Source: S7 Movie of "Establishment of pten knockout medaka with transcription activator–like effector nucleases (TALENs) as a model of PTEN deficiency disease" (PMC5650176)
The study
The authors use TALENs to mutate the two medaka (Oryzias latipes) pten genes, ptena and ptenb. PTEN antagonises PI3K-AKT signalling. They examine embryos lacking both genes (double knockout, dko) and test inhibitors of this pathway on them.

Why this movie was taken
It belongs to the drug-treatment tests. It shows a single ptena-/- ptenb-/- embryo given 15 µM LY294002, a PI3K inhibitor, in fish water for 96 h beginning at 72 h post fertilization. Before drug exposure, eggs were rubbed with waterproof sandpaper for partial dechorionation. One panel, colour transmitted-light view; moving images were captured with a Keyence BZ-9000 microscope. No fluorescent marker or stain is described, so colours are taken to be natural. No structure is labelled. Age at filming, frame interval and scale are not stated, and no clock or scale bar is visible in the first and last frames. The file has 588 frames but only about 55 distinct ones.

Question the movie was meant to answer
What is the state of the blood vessels and of the blood in a dko embryo given the inhibitor from this stage?

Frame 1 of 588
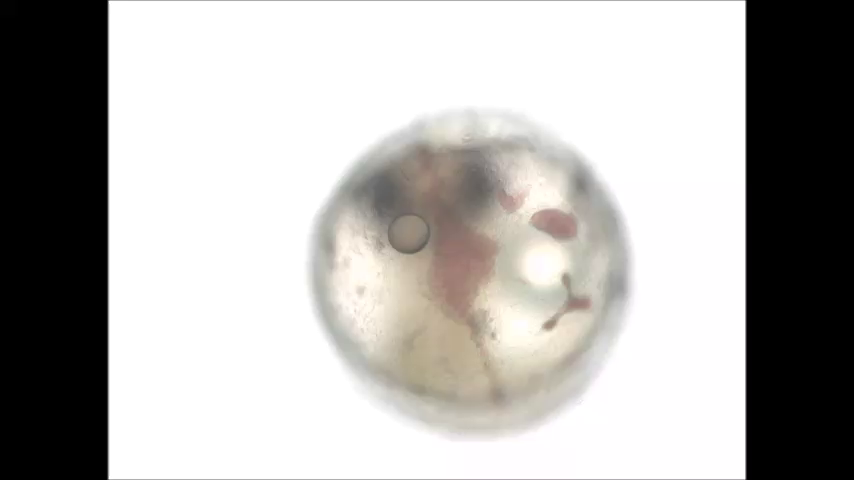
This is a living medaka embryo, curled over its yolk inside the egg. The two dense, pigmented eyes mark the head. In a normal medaka of this general stage, the heart lies beneath the head and pumps blood into the body. Blood returns through veins on the yolk surface, where a thin endothelial lining keeps red cells in narrow, continuous channels. PTEN normally removes the PIP3 that PI3K makes, which limits AKT signalling. Without ptena and ptenb that brake is missing, so LY294002 tests whether lowering PIP3 production from 72 h can restore vessels and blood flow.

Blood has formed, since haemoglobin gives visible colour without any stain, but its distribution is abnormal. A broad mass fills the region from between the eyes onto the yolk, about where venous blood should enter the heart. It narrows into a midline strand that is probably the median yolk vein. Other patches lie apart on the yolk, one of them branched, as if blood fills a short stretch of vessel junction. These patches could be swollen, disconnected vessels or blood that has leaked out, and their walls are not resolved. The clear spheres are probably yolk oil droplets. One frame cannot show whether the heart beats or the blood moves.

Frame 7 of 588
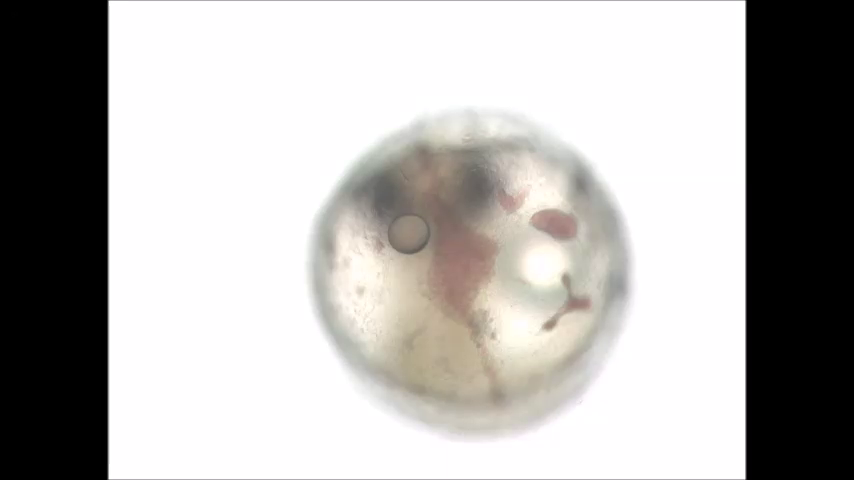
The blood keeps the same distribution, but this step cannot yet say whether it moves. The broad mass on the yolk, the separate patches beside it and the branched pool hold their outlines because the same image is still on view, only slightly refined. Stalled blood and steadily flowing blood would look identical here.

The shape of the side pools is still informative. The sharp, rounded ends of the branched pool fit blood held in a closed stretch of vessel better than blood spreading freely, though a settled clot or a confined leak could look similar. The broad mass has no such blunt end where it narrows into the midline strand, so it could be part of a continuous route.

Between the eyes, where the heart probably lies beneath the head, the slightly different blood tint comes with the same image refinement and says nothing about filling or a heartbeat.

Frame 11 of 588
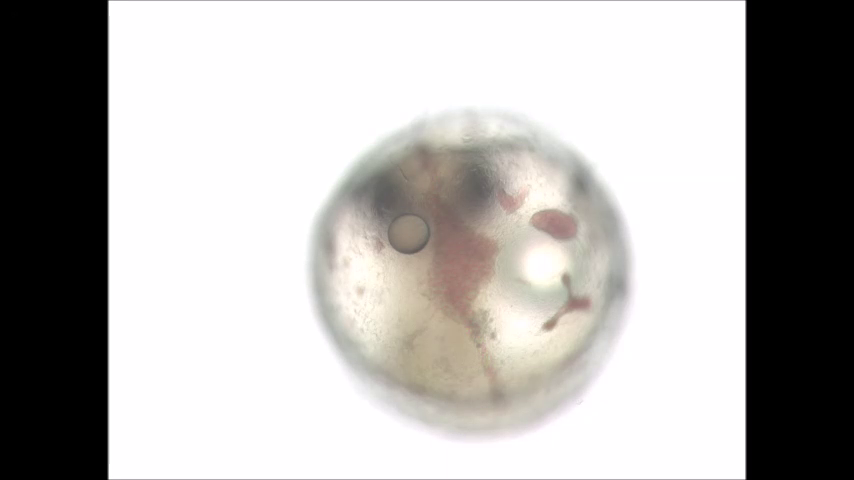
The circulation is still seen at a single moment, so flow and stasis remain equally open. The same image has only become sharper, and the grain that now appears along the lower edge of the mass is detail that was hidden before, not red cells starting to move. The tint between the eyes likewise gives no evidence for or against a heartbeat.

The sharper view shows small dark cells clustered where the mass narrows into the midline strand. They are probably melanophores, which in medaka often settle along yolk vessels. Their position modestly supports reading the strand as the median yolk vein, and the mass as blood along that venous route toward the heart, although no vessel wall is visible to rule out a leak.

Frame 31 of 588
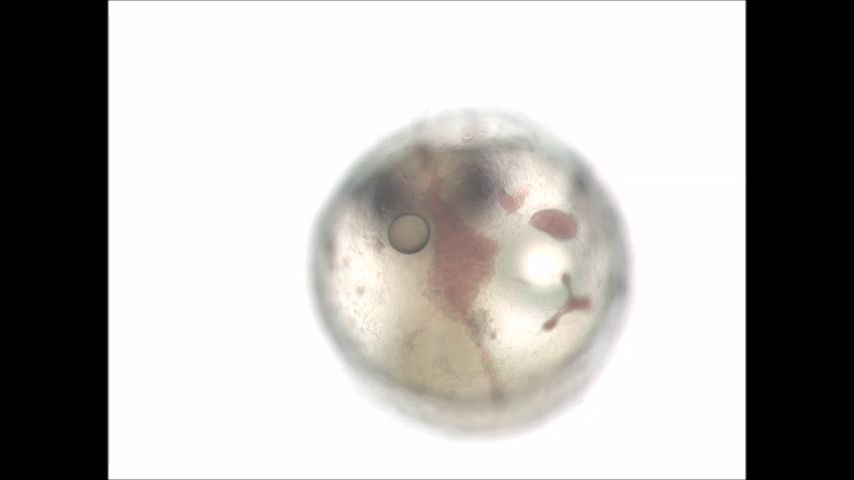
Red cells are probably flowing along the midline while the side pools stay trapped. In this first new image the grain of the broad mass has rearranged within unchanged margins, whereas the isolated patches and branched pool keep theirs. A solid clot would hold its pattern, so the mass is more likely loose cells in an abnormally wide venous channel.

The probable median yolk vein carries specks of mismatched tint, as expected if the camera records its colours in turn while cells move. In the wild-type tail filmed for this study, the presumed artery and vein stagger the tints in opposite orders, which indicates the recording order. Read that way, cells in this strand travel toward the mass, as venous blood returning to the heart should.

Between the eyes the streak looks redder, but tint there fluctuates about as much over the pigmented eyes, so it does not show filling or a beat. The still patches and branched pool suggest that any pumping does not reach them.

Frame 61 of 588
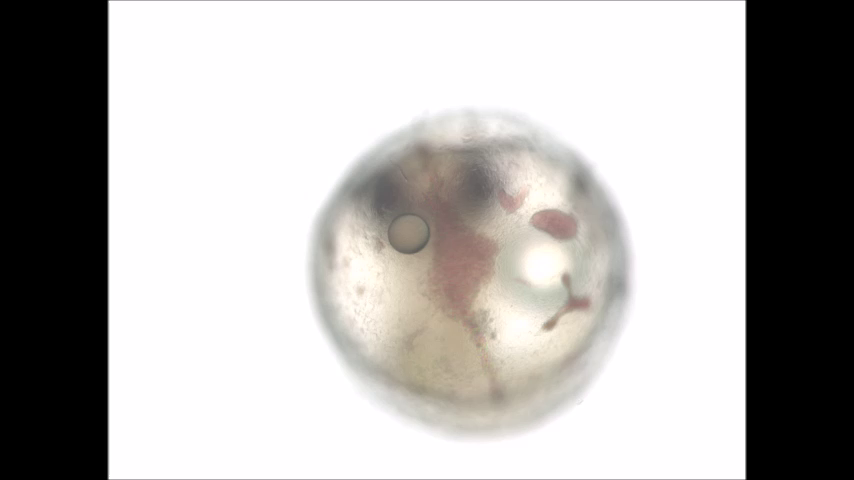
Loose red cells continue to shift in the midline blood, while the side pools stay still. With one new image in this interval, the grain of the broad mass has rearranged again inside the same margins. Fixed margins do not mean stasis here, because a wide, filled channel can carry flow without changing outline. The isolated patches and all three blunt arms of the branched pool keep both outline and internal pattern, as expected if they are closed off.

The tint-mismatched specks in the probable median yolk vein are again staggered in the order that means travel toward the mass, and the vein remains about as full as before. This is continuing venous return by a thin but open vessel.

Between the eyes, the streak is paler and more broken, but that paling comes with an image refresh and not with a new moment in time, so it is no sign that a heart has emptied. Whether this midline flow owes anything to PI3K inhibition cannot be judged from this embryo alone.

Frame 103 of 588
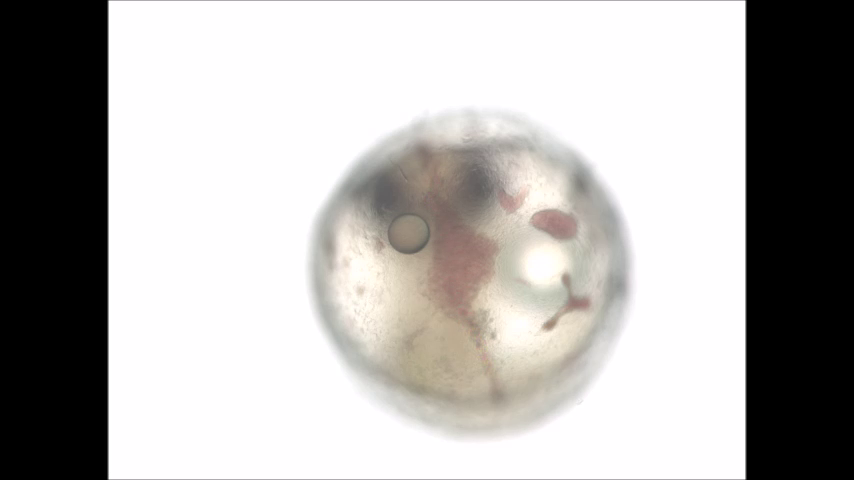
Blood along the midline route keeps moving while the pools off to the side stay trapped. Two new images in this interval each show a different grain in the broad mass, and its lower tip now looks beaded where it meets the probable median yolk vein. The isolated patch and branched pool repeat their pattern almost exactly. Compression would disturb all of these alike, so the contrast points to red cells exchanging within the mass.

In the vein, the staggered tints still run in the order that means travel toward the mass. The broad mass is therefore probably a wide stretch of the venous inflow, fed from the yolk side.

The streak between the eyes is redder and more continuous, but the difference is within the tint flicker seen over the static eyes. Its fine pattern does change, which fits cells moving near the heart, yet the images are too widely spaced to show a fade and return, let alone a rhythm.

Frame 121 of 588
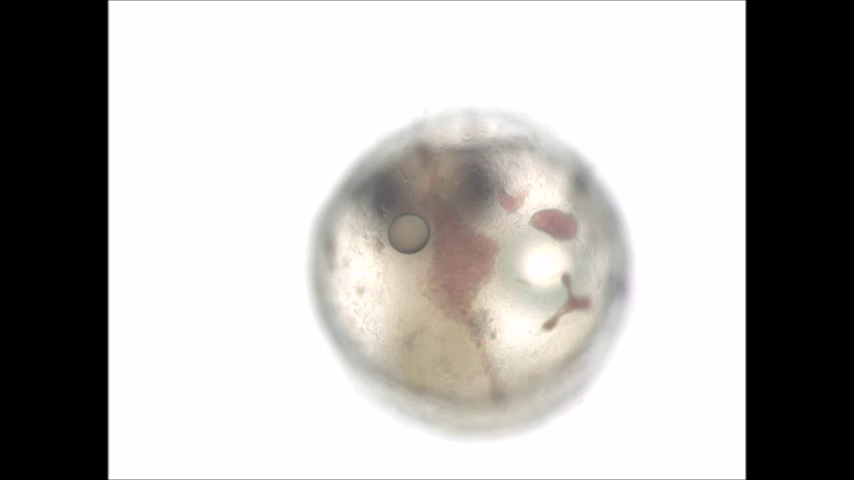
The circulation shows no new moment here: the same image is held and refreshed, so the altered specks, the different bead pattern and the paler streak between the eyes are not movement of blood.

The refreshed view does support the earlier reading of the probable median yolk vein. Its tint-mismatched specks stay plain, and comparable mismatch is lacking in the still pools. This concentration is what moving red cells would leave if the camera records its colours one after another. The isolated patch and all three arms of the branched pool look the same, but with one moment on view this adds nothing to the evidence that they are cut off. Circulation in this LY294002-treated embryo still looks partial.

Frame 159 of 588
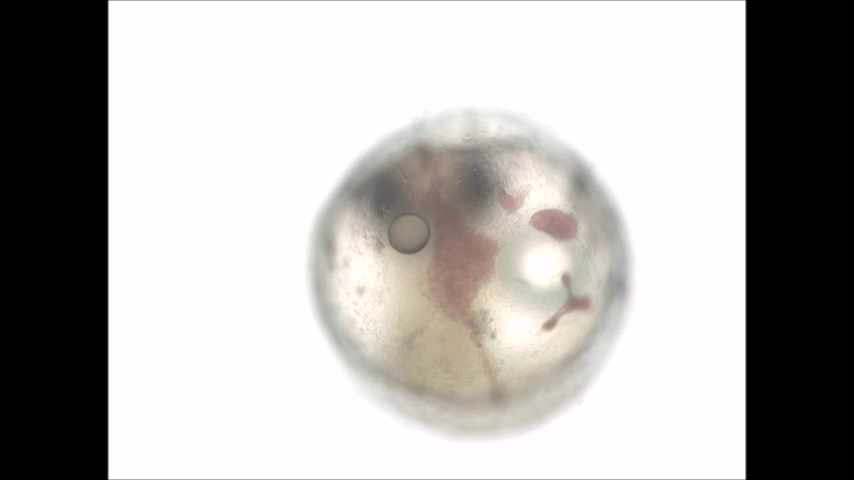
Red cells keep passing along the probable median yolk vein, which stays filled. Two new images in this interval show mixed-tint specks in changed positions, with their contrast maintained, and their stagger still mostly fits travel toward the broad mass. The vein's blood content beside the melanophores is only slightly lower than before, so there is no sign that the cells have paused.

The grain of the broad mass has rearranged again within the same margins. A solid clot would not be expected to do this, so the mass is more likely loose cells in an abnormally wide venous channel, though its wall remains unseen. Between the eyes, the fine pattern of the blood also differs, which fits motion near the heart, but its overall redness does not change reliably.

The isolated patches and branched pool have not changed, so flow still bypasses them. Under LY294002, an open midline route beside closed-off side vessels is the best reading.

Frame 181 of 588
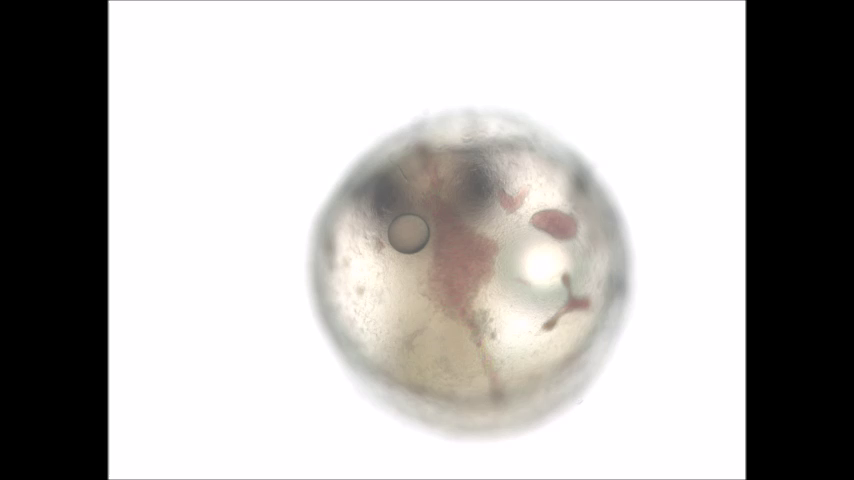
Red cells continue toward the heart side of the probable median yolk vein without emptying it. In the one new image of this interval, specks beside the melanophores and at the beaded junction have changed places, but the strand holds about as much haemoglobin as before. Its staggered tints again fit travel toward the broad mass. What looks like thinning is therefore mainly a new arrangement of cells in a stream that is being resupplied.

The mass has rearranged its grain and keeps its margins, as a wide inflow channel would if supply and outflow roughly balance. Between the eyes, the streak appears narrower and more distinct, but part of this follows an image refresh, so no change in heart filling can be read from it.

The isolated patches and branched pool remain unchanged. Midline flow alongside trapped side pools remains the best reading for this inhibitor-treated embryo.

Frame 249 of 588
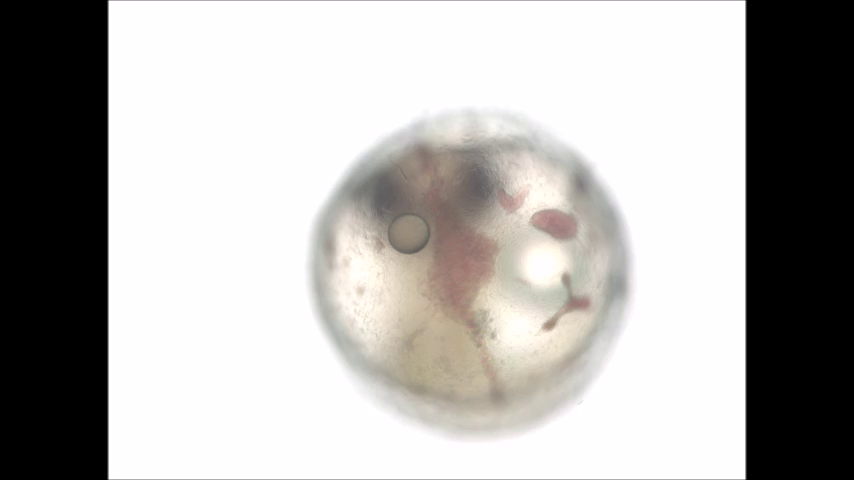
Red cells are a little denser in the probable median yolk vein than at the last view, though the vein was not empty before. Its haemoglobin content has risen by roughly a tenth along the strand, and separate red beads lie beside the melanophores up to the lower tip of the mass. Beads with clear spaces between them suggest cells or small clusters carried in plasma. The pattern changed in each of the three new images on the way here, unlike a clot.

The staggered tints do not give a clear direction in this image. A slower or unsteady phase of pulsed flow could do this, but that is a guess, because neighbouring moments are too far apart to follow a bead.

The broad mass changes its grain within the same margins. The redder look between the eyes is no larger than background tint flicker, so it does not show filling. The isolated patches and branched pool remain fixed and still appear cut off.

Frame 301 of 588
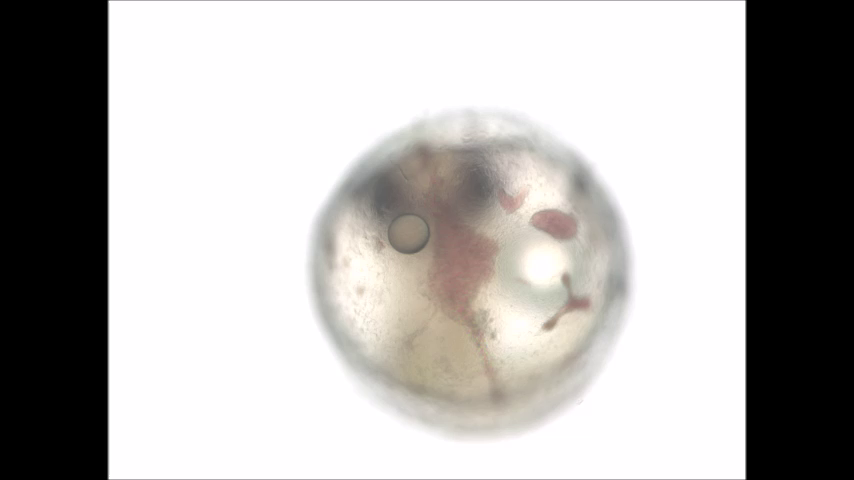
Red cells keep rearranging in the probable median yolk vein without becoming sparser. The separate beads beside the melanophores have given way to a finer line of mixed-tint specks, yet the strand carries as much haemoglobin as before. The stagger of the tints again fits travel toward the broad mass, so this is a fresh arrangement in a continuing stream and not a gap.

The lower margin of the mass, on the side away from the trapped pools, also varies from image to image, and a very fine line seems to join it there. This may be a second small channel feeding the mass, although it is barely resolved.

The mass reshuffles its grain within its margins, as a wide pool would with inflow and outflow in balance. Between the eyes, the blood is paler only after an image refresh, so emptying of the heart cannot be inferred. The isolated patches and branched pool are unchanged and still appear bypassed.

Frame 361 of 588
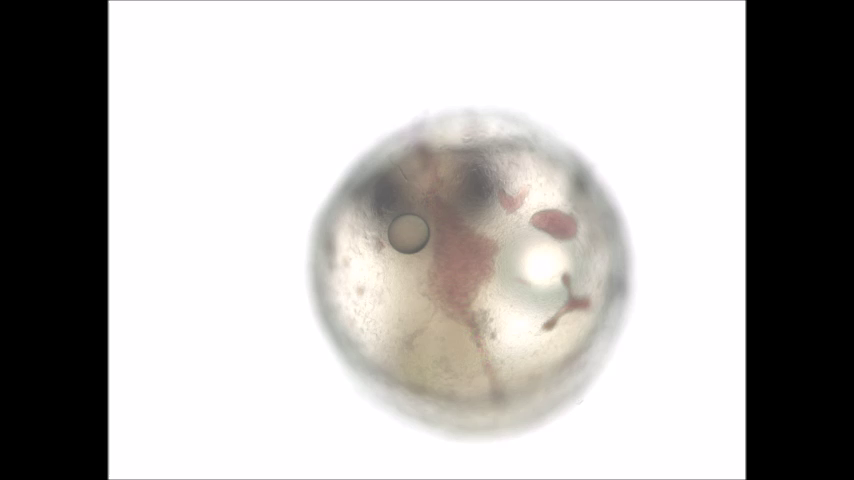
Red cells keep streaming along the probable median yolk vein. The two new images in this interval show tint-mismatched specks at least as strong as before. In the first of them the specks are staggered especially clearly in the order that means travel toward the mass, and the later one agrees in part. The strand holds slightly less haemoglobin than at the last view, by less than a tenth, so the supply varies modestly and does not stop.

Between the eyes, the streak looks redder and more continuous. The last view was unusually pale there because of an image refresh, so this is not evidence that blood has gathered near the heart, and no link between the streak and the vein can be drawn.

The grain of the broad mass differs again within its margins, as loose cells in a wide channel would. The isolated patches and branched pool keep their pattern, still apparently cut off from this flow.

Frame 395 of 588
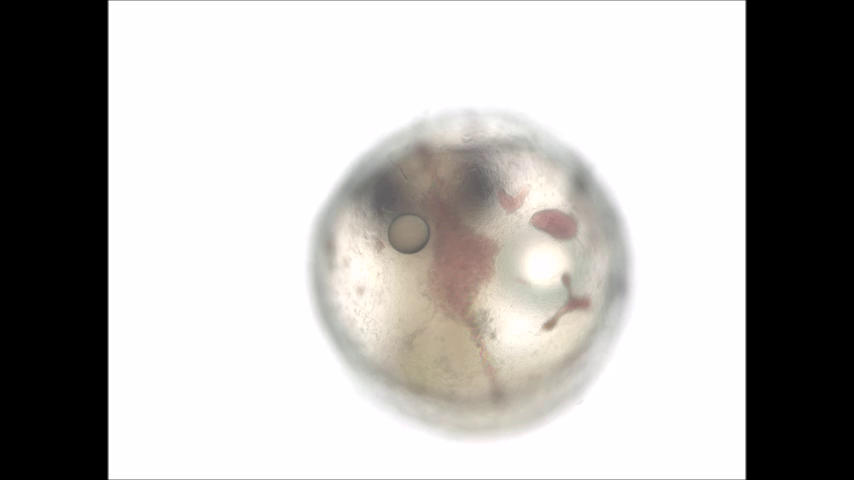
Red cells keep moving through the presumed median yolk vein toward the broad mass. Beside the melanophores, the separate beads have given way to a thinner line of mixed-tint specks, and their stagger again fits that direction clearly. The vein's haemoglobin content is unchanged, so cells leaving this stretch are being replaced. A fixed clot should hold its pattern, and cells merely rocking in place would not be expected to favour one direction in most images.

Between the eyes, the upper streak is paler while blood just below it, where it joins the mass, looks fuller. Blood shifting between the heart and its inflow could cause this, but the difference is close to image flicker and gives no beat.

The mass has a finer, more even grain within the same margins. The isolated patches and branched pool remain unchanged, so the inhibitor-treated embryo still shows no sign of these pools rejoining the circulation.

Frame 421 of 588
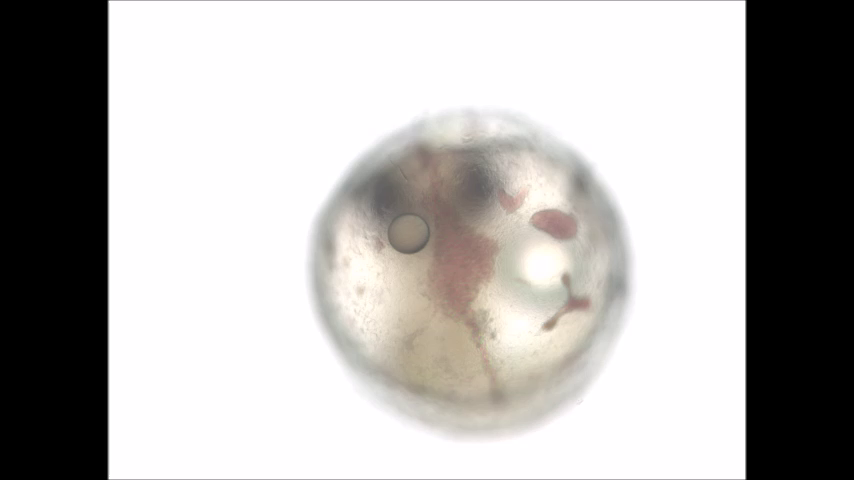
Red cells kept shifting in the presumed median yolk vein and still travel toward the broad mass. In the one new image of this interval, tinted specks fade along the far part of the strand but strengthen beside the melanophores, where the junction with the mass is more beaded. Their stagger keeps the same sense, and the total haemoglobin in the strand hardly changes. The stream is therefore uneven along its length, not halted.

Between the eyes, the upper streak appears redder and runs more continuously into the mass. The whole head also looks crisper, and tint at this depth fluctuates by a similar amount without any blood, so refilling of the heart or its inflow is not shown.

The mass has a coarser grain within the same margins, again as expected of loose cells. The isolated patches and branched pool have not moved, so under LY294002 they still appear cut off.

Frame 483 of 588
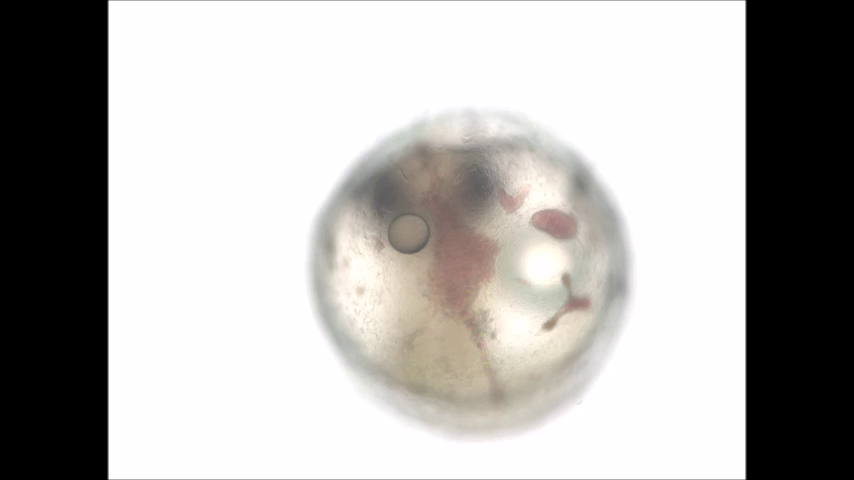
Red cells continue to pass along the presumed median yolk vein, unevenly spread. Beside the melanophores, the red beads have given way to a narrow line of mixed-tint specks, while the far stretch of the strand looks slightly fuller. The haemoglobin content near the mass is unchanged, so this is a redistribution of cells and not a loss. In the two new images on the way here the tints were staggered toward the mass, although the stagger is unclear in the last view.

Between the eyes, the upper streak looks paler and more broken, with blood remaining where it joins the mass. This is within the tint flicker at that depth, and the images are too widely spaced to relate it to a heartbeat.

The mass has a finer, more even grain within the same margins. The isolated patches and branched pool keep their shapes, so midline flow under LY294002 still does not visibly reach them.

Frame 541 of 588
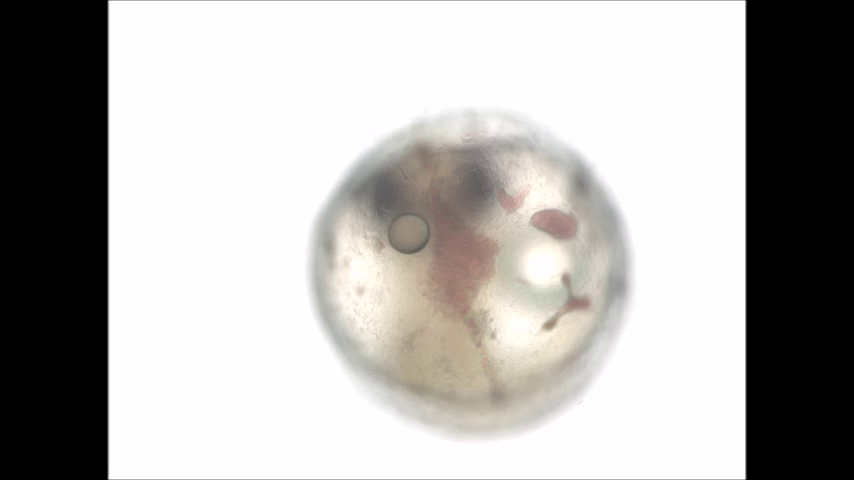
Red cells are slightly less dense in the presumed median yolk vein, by nearly a tenth, but the vein has not emptied. Over the three new images of this interval the beads and mixed-tint specks beside the melanophores changed each time and ended as a thinner, paler line. An uneven supply of cells would look like this. Early in the interval the tints were still staggered toward the mass; in the last view this is weak, so flow may have been slower at that moment.

Between the eyes, the fine pattern of the streak varied from image to image. This fits moving blood near the heart, though its redness does not report filling and no beat can be timed.

The mass again reshuffles its grain within the same margins. The isolated patches and branched pool are unchanged. Probably these side vessels lost, or never made, their connections, which lowering PI3K activity from 72 h has not visibly restored by the time of filming.

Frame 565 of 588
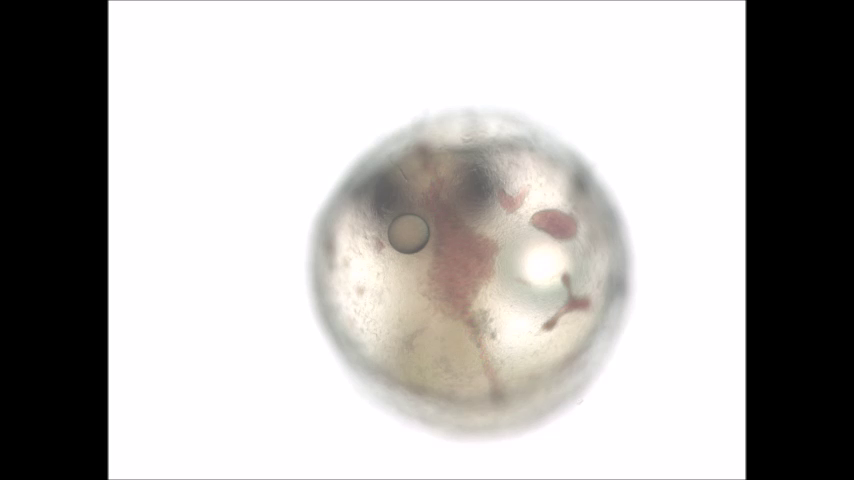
Red cells kept rearranging in the presumed median yolk vein. In the one new image of this interval, the mixed-tint specks are fainter than at most earlier views, while the stretch beyond the melanophores forms a more continuous line to the far end and holds slightly more haemoglobin. The stretch beside the melanophores is as full as before. Weaker tint mismatch could mean slower cells at this moment, as would happen between pulses of flow, but one image cannot show that.

Between the eyes, the thin streak of the last view looks broader and redder where it joins the broad mass. Its pattern has changed, as moving blood would do, but the gain in redness is no larger than the tint changes over the eyes, so refilling of the heart is not established.

The mass changes its grain and keeps its margins, and the isolated patches and branched pool remain fixed, still apparently cut off in this inhibitor-treated embryo.

